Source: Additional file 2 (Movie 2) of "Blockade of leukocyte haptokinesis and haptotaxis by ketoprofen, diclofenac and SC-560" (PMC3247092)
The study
The authors test how three anti-inflammatory drugs, ketoprofen, diclofenac and SC-560, affect the movement of neutrophils and lymphocytes, in collagen gels and in the skin of living mice.

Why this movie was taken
It is the drug-treated half of a pair of intravital recordings of the mouse auricle (outer ear); the other movie is the control without the drug. The mouse is a lysEGFP-ki male, 10-12 weeks old, whose neutrophils express EGFP (green). Blood vessels are labelled by intravenous TRITC-albumin (orange). Ketoprofen gel (2.5%) was put on the ear skin before IL-8, a chemokine used to provoke local inflammation, was injected there. Single panel, fluorescence microscopy with image deconvolution; the logo at lower right is that of the deconvolution software company. About 30 min of recording is compressed to 7 s (90 frames, so roughly 20 s per frame if evenly spaced); no clock is printed. Scale bar 20 µm.

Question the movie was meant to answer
In skin given ketoprofen gel before IL-8, what do neutrophils do, if any are seen, inside the vessels and in the surrounding tissue over the recording?

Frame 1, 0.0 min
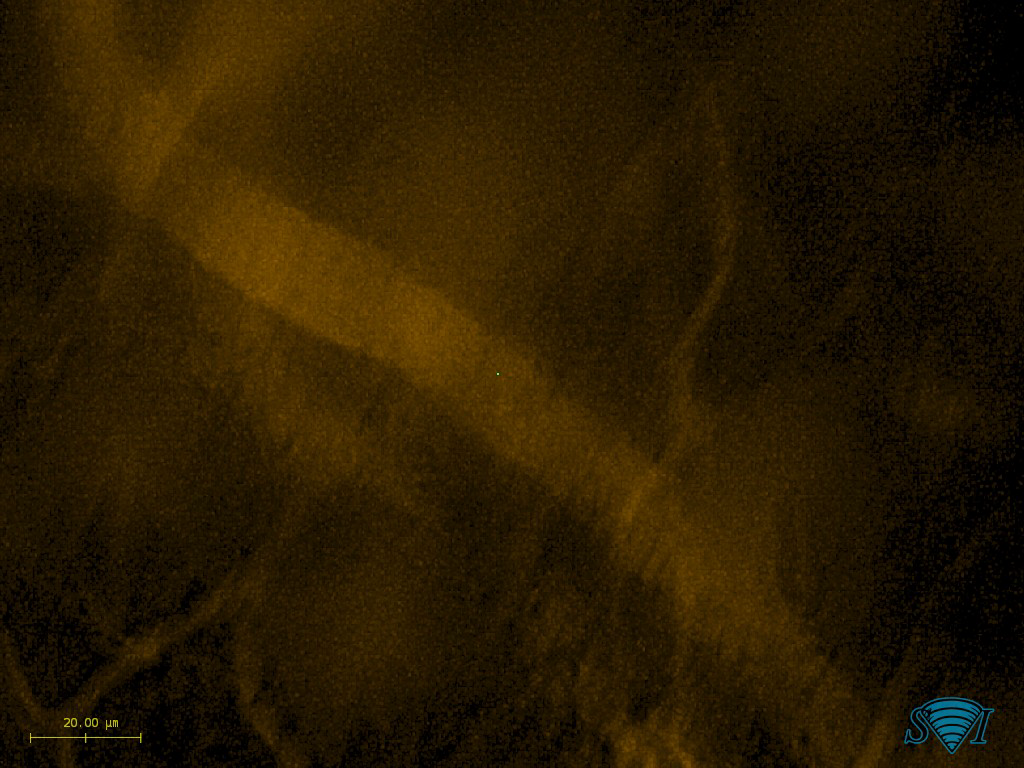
Blood plasma, marked by TRITC-albumin, fills a branching microvascular bed in the ear dermis. The main vessel is roughly 20 µm wide, joins other vessels at one end, and is flanked by capillaries only a few micrometres across. Its calibre and branching suggest a postcapillary or collecting venule, though flow direction, which would settle this, cannot be read here. In inflamed skin generally, venules are where neutrophils leave the blood: selectins make them roll, IL-8 acting through CXCR2 (mouse neutrophils respond to the human chemokine) activates their integrins, and they arrest, crawl, cross the endothelium and migrate through the matrix. The experiment asks whether ketoprofen, a cyclooxygenase inhibitor, given before IL-8 alters any of these steps.

At this moment no EGFP-expressing neutrophil is rolling, adherent or in the tissue. The lone EGFP-channel speck over the venule is well under a micrometre, far too small for a neutrophil about 10 µm across, and is probably a detector or deconvolution artefact. Albumin is concentrated in the lumen, so the vessel still holds plasma; the faint haze outside could be out-of-focus vessels or slight leakage. Freely flowing cells could pass unseen between frames, so this excludes only visible, lingering neutrophils, and one frame cannot attribute their absence to the drug.

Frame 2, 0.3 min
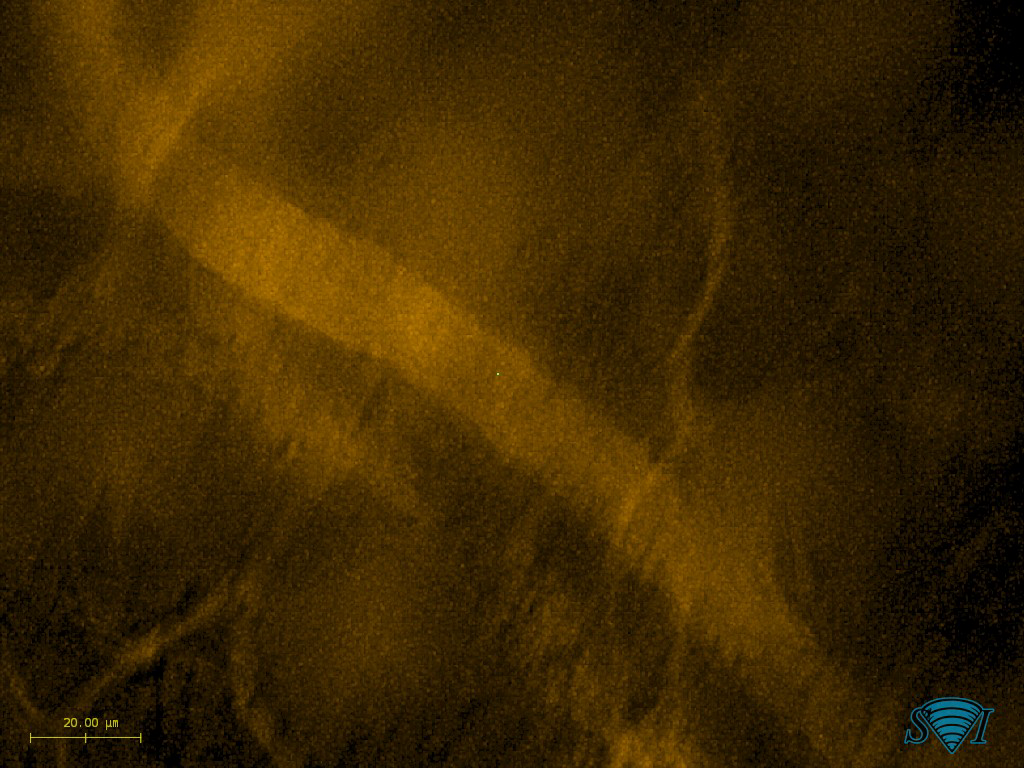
No neutrophil has entered the venule, attached to its wall or appeared in the surrounding dermis, so no recruitment step is visible over these first 20 seconds or so. The venule keeps its calibre and branching, with no sign of dilation or constriction. TRITC-albumin signal rises in the lumen and tissue together, and the venule stays distinct from its surroundings. Leakage alone should brighten the tissue relative to the plasma, so this pattern does not show the endothelial barrier opening. A small change in focus or illumination is the likelier cause, though more tracer in the blood is possible.

The lone EGFP-channel speck holds exactly the same image position while the nearby capillaries shift slightly, which strengthens the earlier reading that it is a detector artefact and not part of a cell. The interval is still too short to link the absence of neutrophils to ketoprofen, because recruitment after IL-8 typically develops over minutes to hours.

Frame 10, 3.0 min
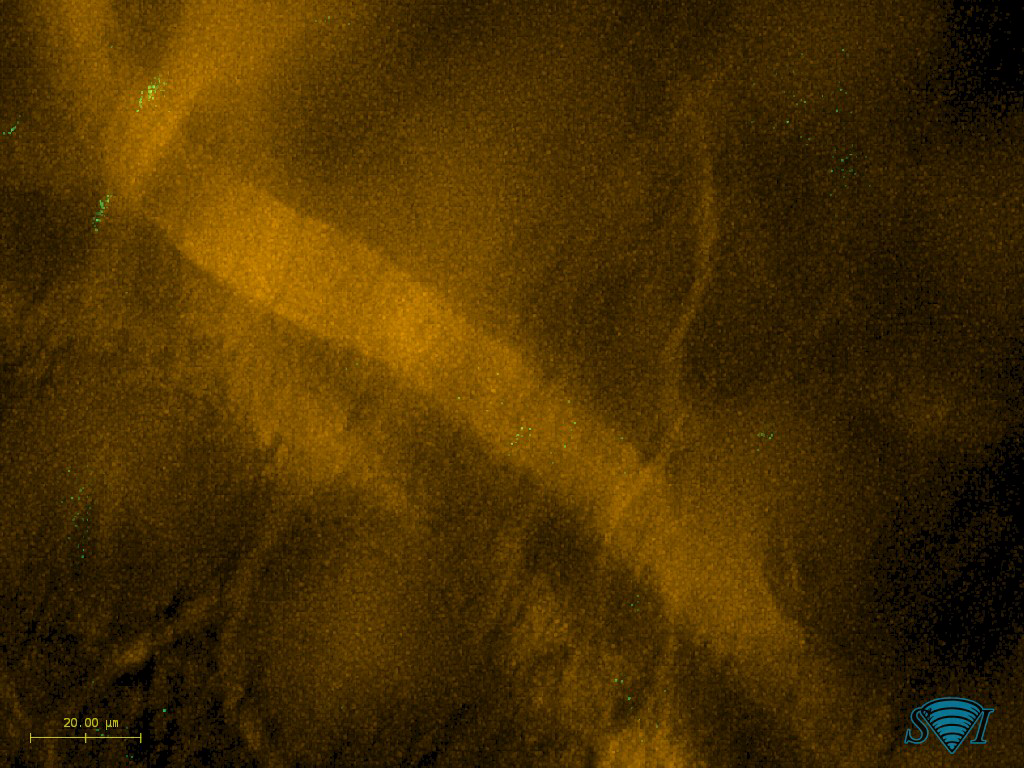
Neutrophils may be starting to pass through the vessels, but none has visibly arrested or settled in the dermis. EGFP signal appears as ragged patches about 5 µm across around the vessel junction, with a thin trail along the adjoining venule edge around 1.3 min. These vanish within a frame or so, and by 3.0 min new patches lie in one joining branch and just beside the junction. Such brief visits would fit cells carried by blood or rolling too fast to follow. An adherent or crawling neutrophil should persist from frame to frame, so there is no evidence of firm adhesion or transmigration. The patches are too broken up to count as definite cells.

Fainter specks elsewhere recur at roughly the same sites, which probably reflects dim autofluorescence or noise crossing the display threshold. The venule keeps its calibre, and TRITC-albumin flickers without a lasting shift toward the tissue, so neither dilation nor leakage is evident. Ketoprofen's contribution remains untested here.

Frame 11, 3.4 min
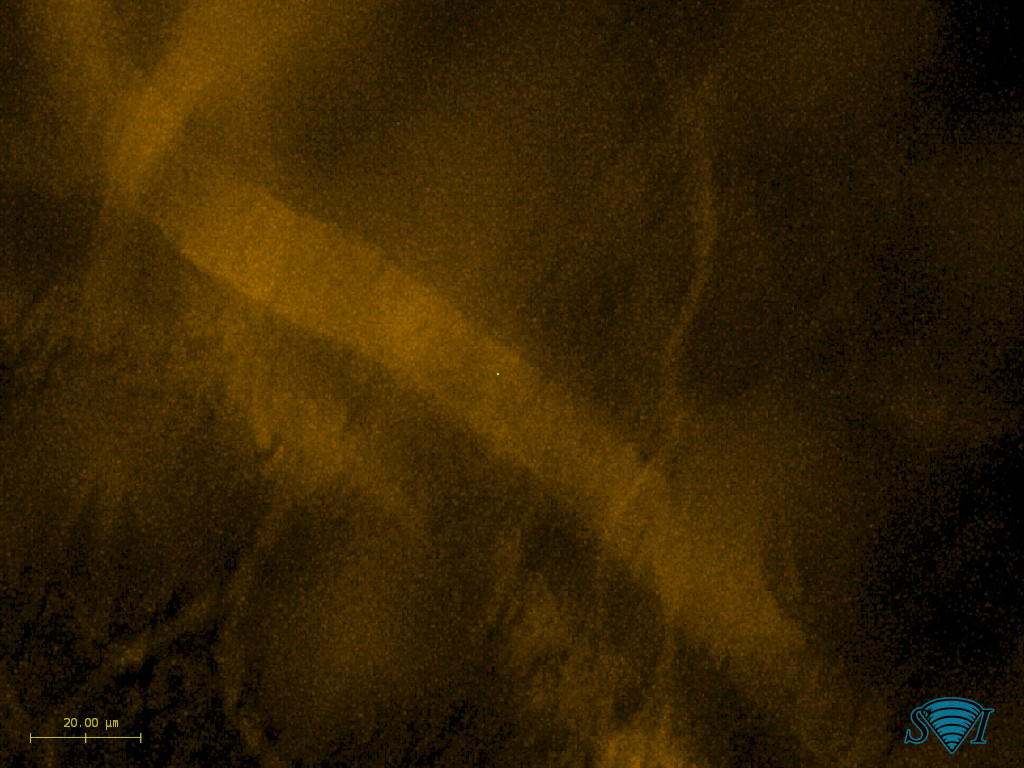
No neutrophil is detectable in the venule, its branches or the dermis at 3.4 min, and no recruitment step has advanced. The EGFP patches at the vessel junction have gone, but so have the scattered specks across the field, just as TRITC-albumin dims in plasma and tissue alike. Blood-borne cells leaving would clear the patches but would not explain this field-wide loss, so a drop in illumination or focus probably contributes.

That weakens my previous argument: because weak EGFP can fall below the display threshold, a patch vanishing does not by itself show that a cell moved on or failed to adhere. A bright, in-focus neutrophil arrested on the wall should probably still show, and none does.

The venule keeps its calibre and stays distinct from the dermis, so the dimming gives no evidence of constriction, plasma loss or leakage. The one remaining speck is the fixed artefact noted earlier.

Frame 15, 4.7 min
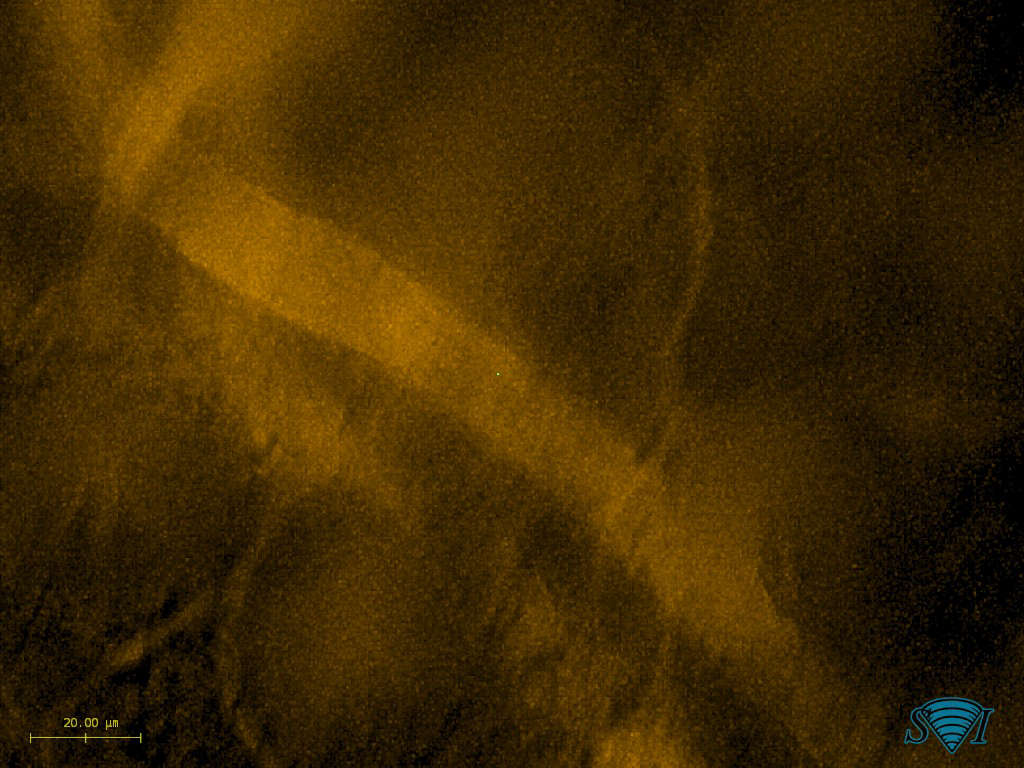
The ear vessels stay filled with plasma, and no neutrophil visibly rolls, adheres or enters the dermis between 3.4 and 4.7 min. The venule keeps its calibre and sharp edges. TRITC-albumin rises, falls and rises again in plasma and tissue together within about a minute, too fast and too reversible for vessel leakage or tracer clearance, so it probably reflects focus or illumination.

The EGFP patches and specks do not return even when TRITC-albumin brightens at 4.0 and 4.7 min. I therefore put too much weight on general dimming at 3.4 min: cells may have moved on, or EGFP detection may vary independently of the albumin channel. Either way, no bright neutrophil has stayed visibly attached here.

The thin capillary beside the venule stays plasma-filled, standing out about 1.5-fold from its surroundings at 4.0, 4.4 and 4.7 min, so its perfusion gives no sign of changing. This quiet interval fits weak recruitment, but ketoprofen's role needs the control.

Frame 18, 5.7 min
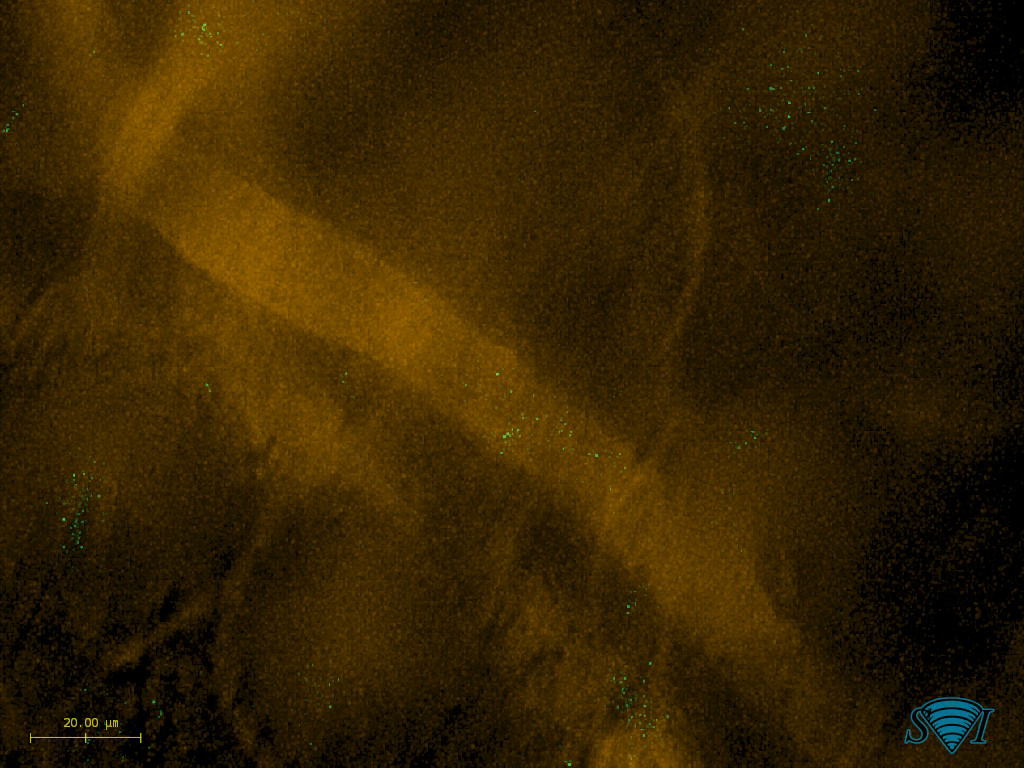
No neutrophil has visibly arrested or entered the dermis: the EGFP signal that returns by 5.4 min is scattered specks, with no compact cell body about 10 µm across. Sparse clusters appear together in the dermis and over the lower venule, and most remain at roughly the same sites at 5.7 min. Separate cells would be unlikely to arrive everywhere at once, so stationary weak sources crossing the detection threshold are more likely, perhaps autofluorescence or resident macrophages, which also express lysEGFP at lower levels.

TRITC-albumin meanwhile dims in plasma and tissue. This supports the earlier suggestion that EGFP detection varies independently, and makes the 3.4 min disappearance poor evidence that cells left.

A denser cluster about 7 µm wide is new in the upper joining branch at 5.7 min. It could be a passing neutrophil, but only persistence or coherent movement would show that. The venule's calibre is unchanged.

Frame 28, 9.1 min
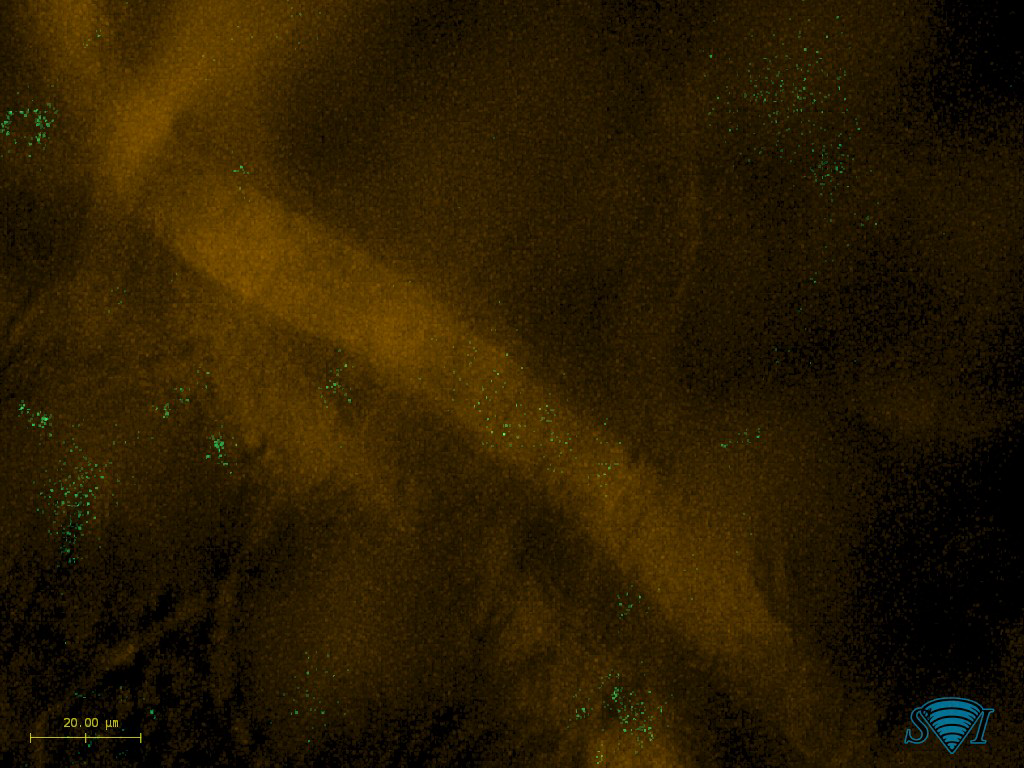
An EGFP-positive cell lies in the joining branch at 7.8 min, and signal is there again at 8.8 min, the first convincing neutrophil in this recording. Its bright body is about 19 µm long and stretched along the branch near the junction; the view at 8.1 min repeats the 7.8 min image. At 8.4 min it is undetectable, but so are all the weak dermal specks, so that loss does not show the cell leaving. The 8.8 min body, about 11 µm long, lies within a few micrometres of the first. By 9.1 min the branch is empty although the specks are strong, so the cell has probably left or gone out of focus. One neutrophil held for about a minute would fit, as would two cells slowed at one site. Freely rolling cells usually move at tens of micrometres per second in mouse ear venules (PMC7700516), too fast to linger.

In the dermis, denser EGFP clusters 8 to 10 µm long appear at 6.1 min far from the venule, at 6.4 min beside the junction and at 7.1 min about 15 µm outside the wall. Each is missing from the next separate image, while weak specks remain. Neutrophils in unseen capillaries or cells briefly in focus could explain them; no migration is traced.

The venule keeps its calibre, and plasma has gained contrast over the dermis since the start, the opposite of leakage, although focal drift may contribute.

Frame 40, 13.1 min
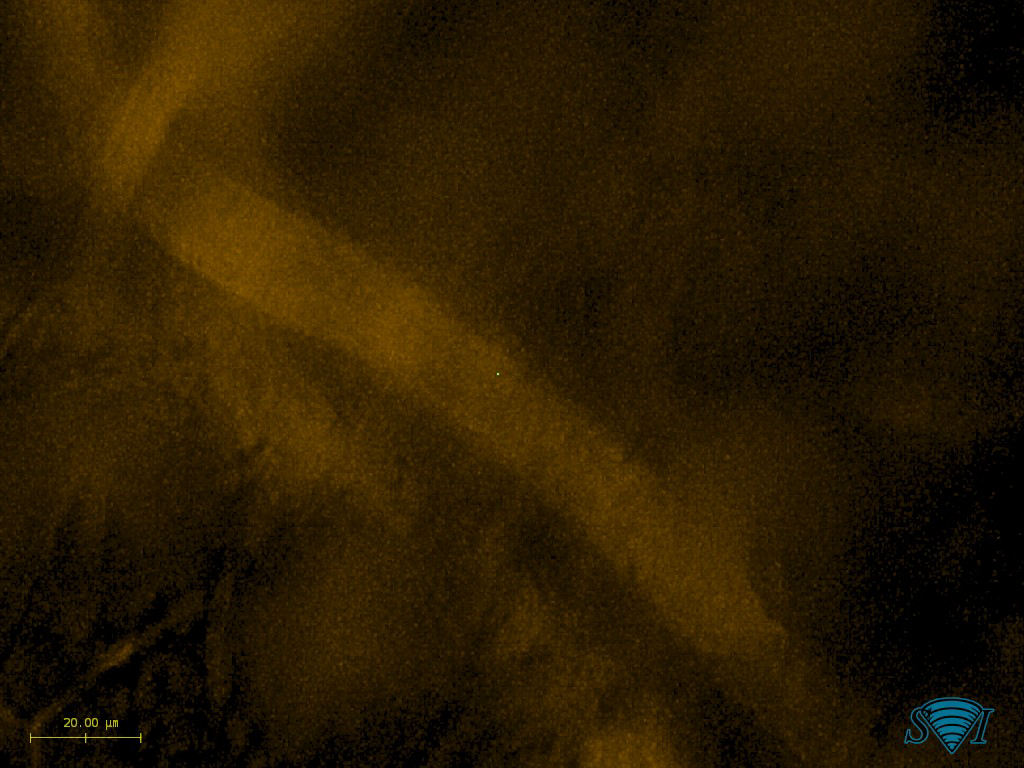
EGFP-positive cells show briefly outside the venule at 11.1 min and in the joining branch at 11.5 min, but neither is seen crossing the endothelium or migrating. The 11.1 min signal is a compact cluster about 12 µm long, a few micrometres beyond the plasma-filled lumen. Weak specks marked almost the same site at 9.1 and 9.8 min, so a stationary perivascular cell coming into focus, such as a resident macrophage, is possible. By 11.5 min the cluster is almost gone although weak dermal specks elsewhere persist, so a field-wide loss of EGFP detection does not explain it. A focal shift or a neutrophil carried through an unseen capillary could; crawling clear of the site in under half a minute would be unusually fast.

The 11.5 min body is about 15 µm long and lies along the branch, near the site occupied at 7.8 and 8.8 min, with a looser group further up the same branch. Repeated appearance there suggests successive neutrophils slowed at the junction, or one cell intermittently in focus. Smaller dermal clusters also appear at 9.8 and 10.1 min without a traceable path.

From 11.8 to 13.1 min all EGFP sources, including the weak specks, are undetectable, so departure of the branch cell cannot be tested. Venule calibre and albumin contrast are unchanged. Recruitment still looks sparse, without isolating ketoprofen's effect.

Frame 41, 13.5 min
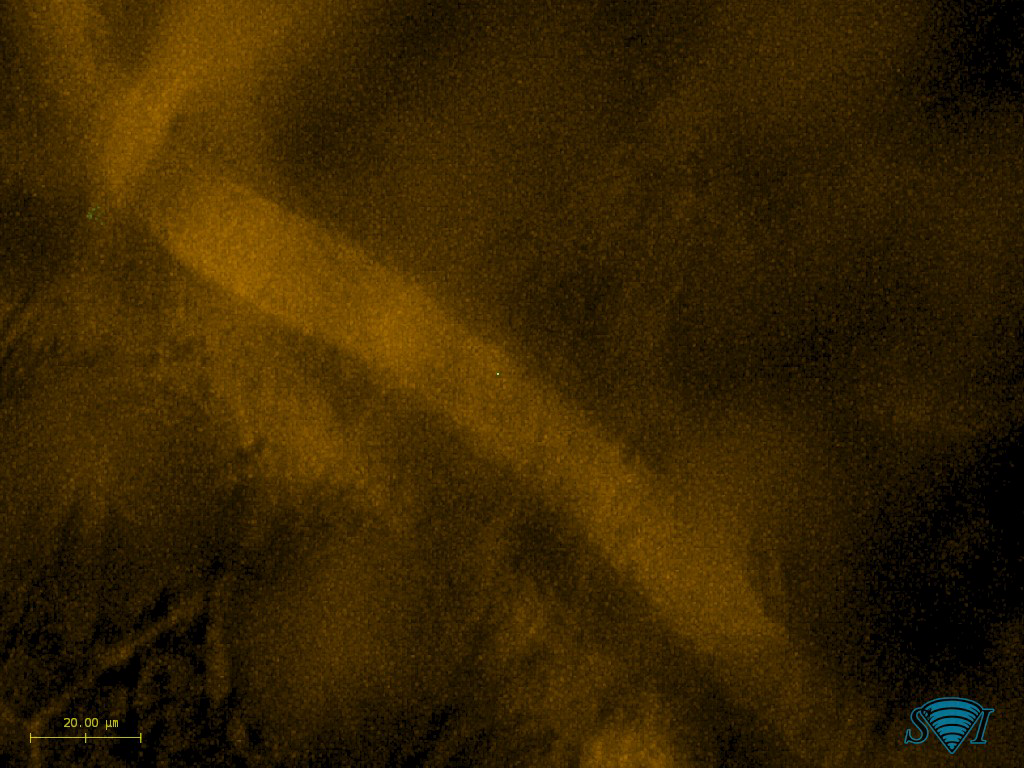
No neutrophil has visibly arrested in the venule or entered the dermis by 13.5 min, so recruitment has not advanced. A faint EGFP cluster roughly 3 µm across appears at the outer edge of the vessel junction, where nothing was detectable at 13.1 min. It is much smaller and dimmer than the neutrophil-like bodies seen in the joining branch at 7.8 and 11.5 min. It could be the edge of an out-of-focus neutrophil at the vessel wall, or a weak stationary source crossing the detection threshold. The dermal specks stay absent, so a field-wide gain in EGFP detection is not an obvious cause, but only persistence or movement along the wall would make it a convincing cell.

TRITC-albumin brightens in plasma and tissue together while the venule keeps its calibre and edges. This repeats the earlier reversible fluctuations and gives no sign of leakage or dilation.

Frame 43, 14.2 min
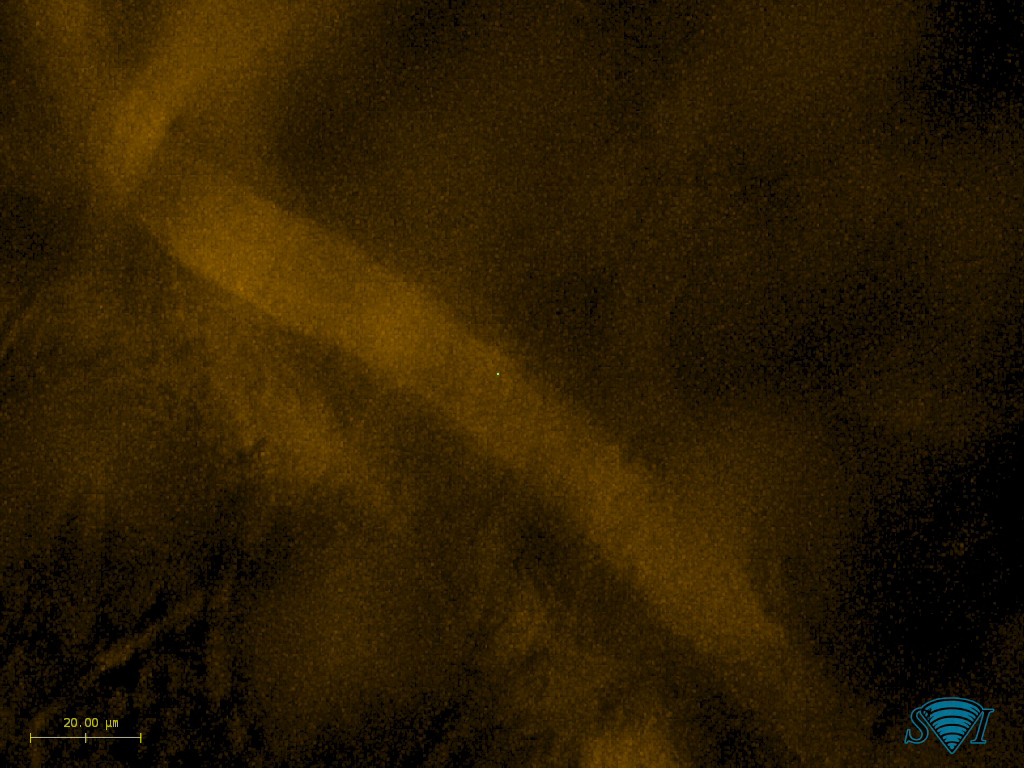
No neutrophil is visibly rolling, arrested or in the dermis at 14.2 min, so recruitment has not advanced. The small EGFP cluster at the edge of the vessel junction is gone within about 40 seconds, with no matching signal further along the wall or in the nearby tissue. It therefore gives no support for a neutrophil adhering or crawling there, but its loss does not exclude one: no EGFP source is detectable anywhere in the field now, and TRITC-albumin also dims over this interval. A cell carried off in the blood and a weak stationary source dropping below detection both remain possible.

The dimming affects plasma and dermis together while the venule keeps its calibre and outline, so it again shows neither leakage nor constriction. Nearly halfway through the recording, the neutrophil-like bodies in the joining branch and the cluster outside the wall are the main candidates, and all were brief. Such sparse traffic is compatible with suppressed recruitment under ketoprofen, but also with a slow IL-8 response or few neutrophils reaching this venule.

